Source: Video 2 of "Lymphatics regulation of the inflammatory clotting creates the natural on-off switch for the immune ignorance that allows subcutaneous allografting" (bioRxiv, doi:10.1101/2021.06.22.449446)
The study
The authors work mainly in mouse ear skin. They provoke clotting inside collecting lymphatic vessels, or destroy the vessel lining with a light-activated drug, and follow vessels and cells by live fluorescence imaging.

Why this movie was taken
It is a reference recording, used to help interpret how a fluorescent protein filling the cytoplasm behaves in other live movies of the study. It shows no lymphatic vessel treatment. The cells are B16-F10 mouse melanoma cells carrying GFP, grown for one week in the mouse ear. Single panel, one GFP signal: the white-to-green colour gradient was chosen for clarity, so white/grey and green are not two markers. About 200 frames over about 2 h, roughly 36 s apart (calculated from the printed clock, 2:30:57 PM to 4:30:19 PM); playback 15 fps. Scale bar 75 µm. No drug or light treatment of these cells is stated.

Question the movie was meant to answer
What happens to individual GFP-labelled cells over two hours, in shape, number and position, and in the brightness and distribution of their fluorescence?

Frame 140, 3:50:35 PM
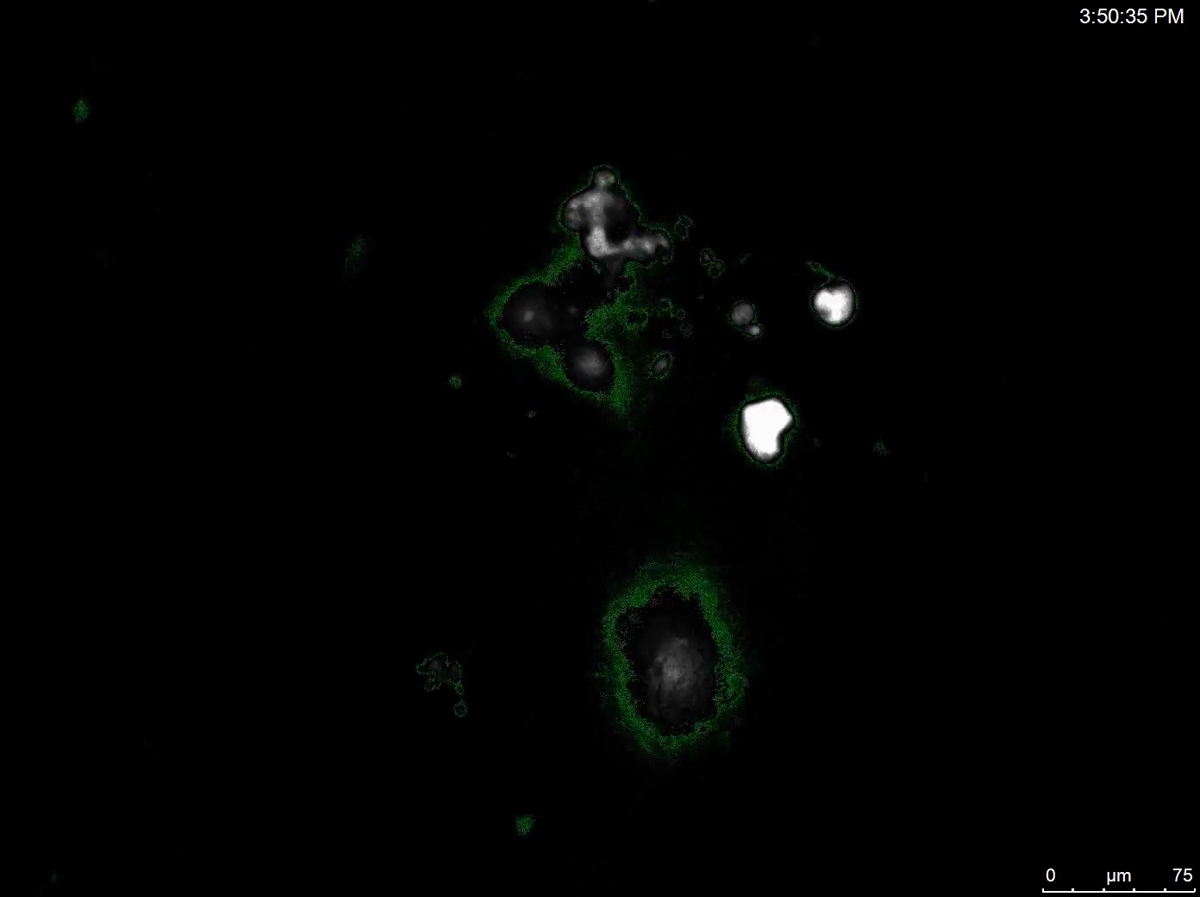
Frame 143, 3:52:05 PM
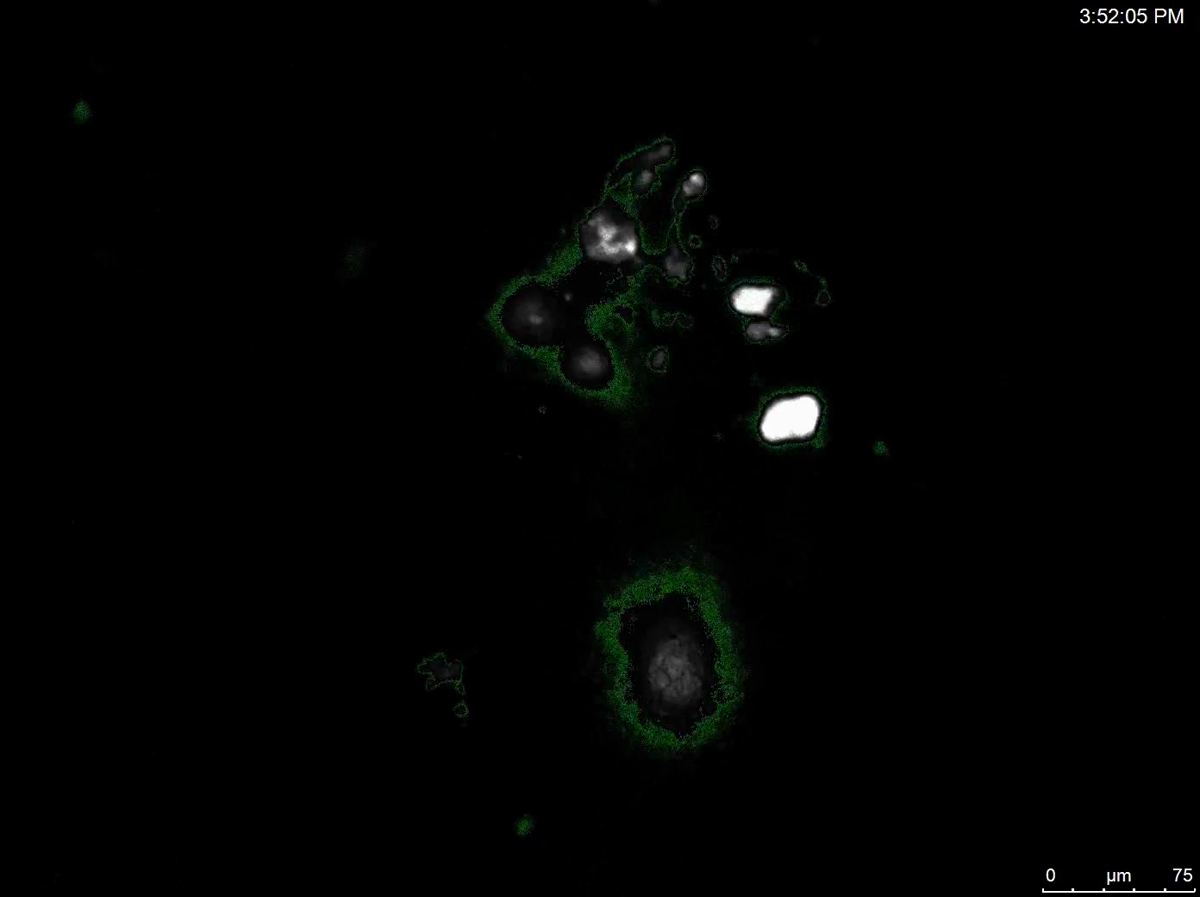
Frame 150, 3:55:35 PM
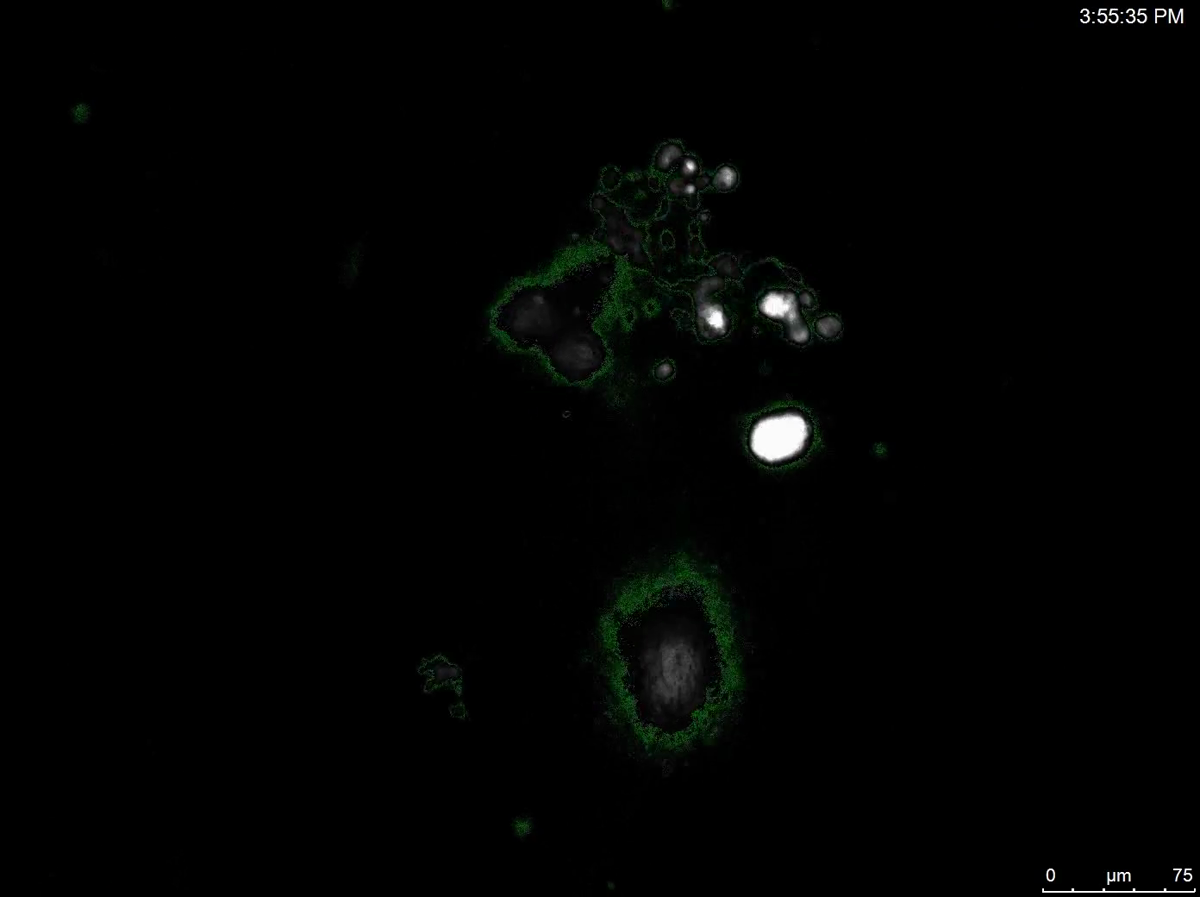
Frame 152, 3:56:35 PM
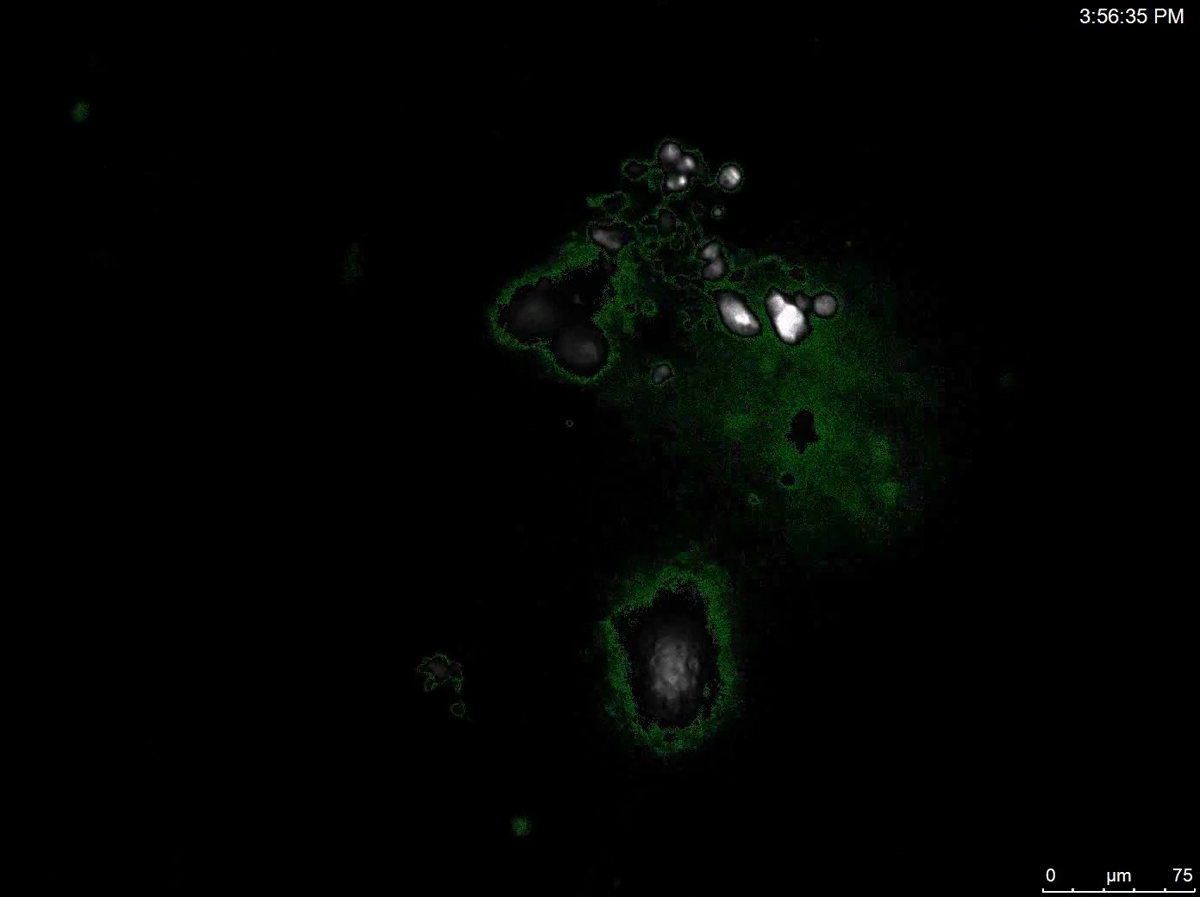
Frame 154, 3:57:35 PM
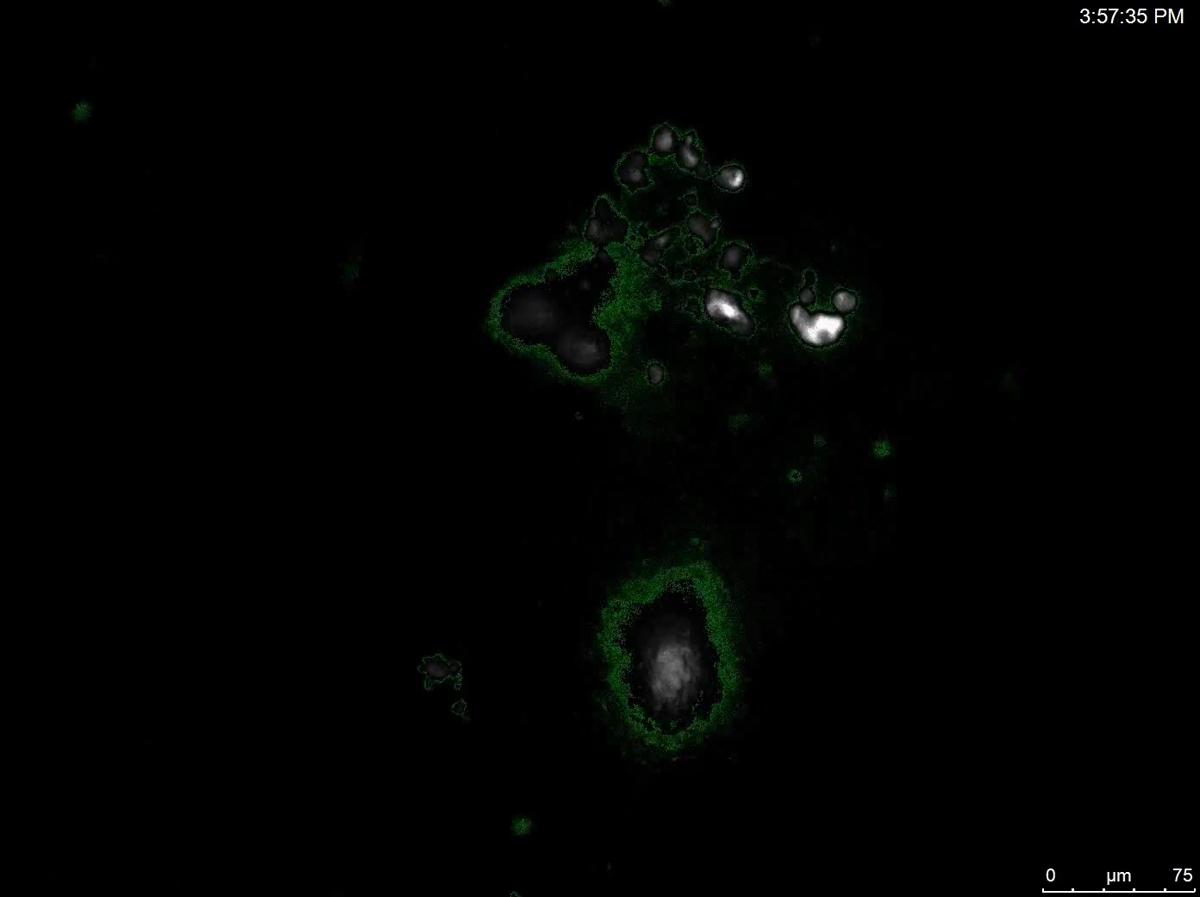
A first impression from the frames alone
All-at-once GFP release: one body bursts within 30 s without a visible leak beforehand. Seen: a compact saturated body is replaced within one sampling interval by a diffuse cloud roughly 150 µm across that has almost gone one interval later. Nearby fragments stay sharp and keep their signal. This is the direct signature of abrupt membrane failure in a cytoplasmic-protein reporter, and it is so brief that slower imaging would record only an unexplained disappearance. Inference: lytic death by regulated rupture, immune pores or osmotic failure. Saturation could hide a slow earlier leak.

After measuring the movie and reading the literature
Melanoma cell bursts, emptying GFP within 30 seconds
In one recorded event (1 cell, 1 movie), a rounded green tumour cell in a mouse ear loses its fluorescent protein as a fading cloud within one 30-second frame, which the authors already describe as a necrotic cell that 'explodes'; whether it leaked slightly beforehand cannot be told.

What could not be shown comes first. There is one event, in one movie, with no death dye, no depth stack and a saturated cell, so neither the cause nor a truly leak-free onset can be tested. The leak test came out partly against the first reader. In the last frame before the burst the faint halo next to the cell is the brightest of 14 frames on two of four sides. Farther out nothing changes, but clipping to black could hide even a substantial leak there.

The burst itself is real. A rounded, cell-sized GFP body is intact at 3:56:05 (frame 151), replaced by a diffuse cloud at 3:56:35 (frame 152) and almost gone at 3:57:05. Bright pixels at its site fall from 2083 to zero, while diffuse green pixels rise about ninefold and then drop. No body of that size appears elsewhere. No other step in the 200 frames is comparable. The cloud is 106 to 151 um across depending on threshold. Neighbours do not share the loss, although nearby fragments brighten by 15% and the left pair dims by 6%.

Escape of soluble protein through a failed membrane is the natural reading. The cloud width is what freely diffusing GFP would reach in about 7 to 30 seconds (the diffusion constant is general knowledge). The body had rounded about seven minutes earlier and its projected area then stayed level. A volume estimate rose during the rounding, but it rests on a symmetry assumption. Dark spots inside the cloud are probably brighter GFP residue shown by a non-monotonic colour table.

Regulated rupture, immune pores, osmotic failure, lysis after apoptosis and light damage all remain possible. Sudden release of soluble probe can follow caspase activation (PMC5253725), so release alone does not name the death pathway.

The source paper already reports this event. Its Video 2 caption says the bottom daughter cell 'explodes' with GFP diffusing out in one or two frames, and the published still is the cloud frame. Stills of Videos 1 and 3, Fig. 7 and Supplementary Fig. 1 add no B16 burst. Comparable release of soluble protein is known in culture and from B16 cells, and NINJ1-driven rupture is established elsewhere. Zero of two other movies show a cloud, but neither is a fair test. What remains new is only measurement of a described event.

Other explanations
1. Secondary (post-apoptotic) lysis. For: the sibling fragments in the same minutes, and this body rounds first; PMC5253725 needs a caspase probe to separate primary from secondary necrosis. Against: no fragmentation of this body seen. About 35% within the lytic explanation; untested.
2. Imaging phototoxicity. For: both products of the brightest cell die while dimmer neighbours stay. Against: nothing direct. About 30% as contributor; no unilluminated control.
3. Immune killing. No immune label; about 15%; untested.
4. Slow leak ending in collapse rather than an all-at-once failure. For: near halo rising in 149-151 on the right. Against: far ring unchanged until 152 and a body still saturated in 151, both weakened by clipping. About 25%.
5. Focus or depth change. Against: neighbours remain sharp and none shares the loss, the cloud is irregular and gone in a frame, the body does not return. About 3%.
6. Encoding or splice artefact. Against: regular clock and continuous neighbours. About 1%.
7. The body is a motile non-daughter cell or cell piece carrying GFP. For: apparent centroid speed of several to about 40 um/min, fastest in frames 117-121. Against: thin tether to the parent and the authors' reading. About 10%; no lineage marker.

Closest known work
Nearest: the source preprint 10.1101/2021.06.22.449446 (opened): the same cell, same frame, same reading. Left as new: only measurements of timing, cloud size and display limits.
PMC5253725 (opened): sudden release of a soluble fluorescent probe at primary or secondary necrosis. Same principle; cultured cancer cells with a caspase readout.
PMC9691348 (opened): B16 cells release cytosolic tfRFP through gasdermin-E pores. Same parental line and a soluble reporter; immunised mice with liver metastasis plus culture; no single 30 s burst in the passages read.
PMC10987646 and PMC9754625 (opened): NINJ1 executes membrane rupture. Same class of event; cultured cells with the mechanism tested, which it is not here.
PMC3978193 (opened): the group's propidium iodide evidence of necrosis after lymphatic PDT; different cells.
PMC7681101 (search listing only): intravital CTL killing with FRET sensors.

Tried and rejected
Body moved elsewhere: no body of its size in the field afterwards and whole-field bright signal drops by about 420k. Focus, gain or global motion: neighbours do not share the loss, though fragments rise 15% and the left pair falls 6%. Splice: clock regular at 30 s; the nearest gap found is 3:24:52 to 3:31:15, frames 104-105. Void in the cloud: probably colour-table inversion. Swelling before rupture: area flat after rounding; a spheroid volume estimate does rise about 4,400 to 7,600 um3 during rounding, which speaks for swelling then, but it assumes rotational symmetry and a glare-sensitive threshold, so swelling is neither shown nor excluded. 'No leak beforehand': not upheld. Repeat in Video 1: the two sharpest drops I inspected were a field-wide dimming at frame 110 and an extravascular spot vanishing at 119, without cloud.

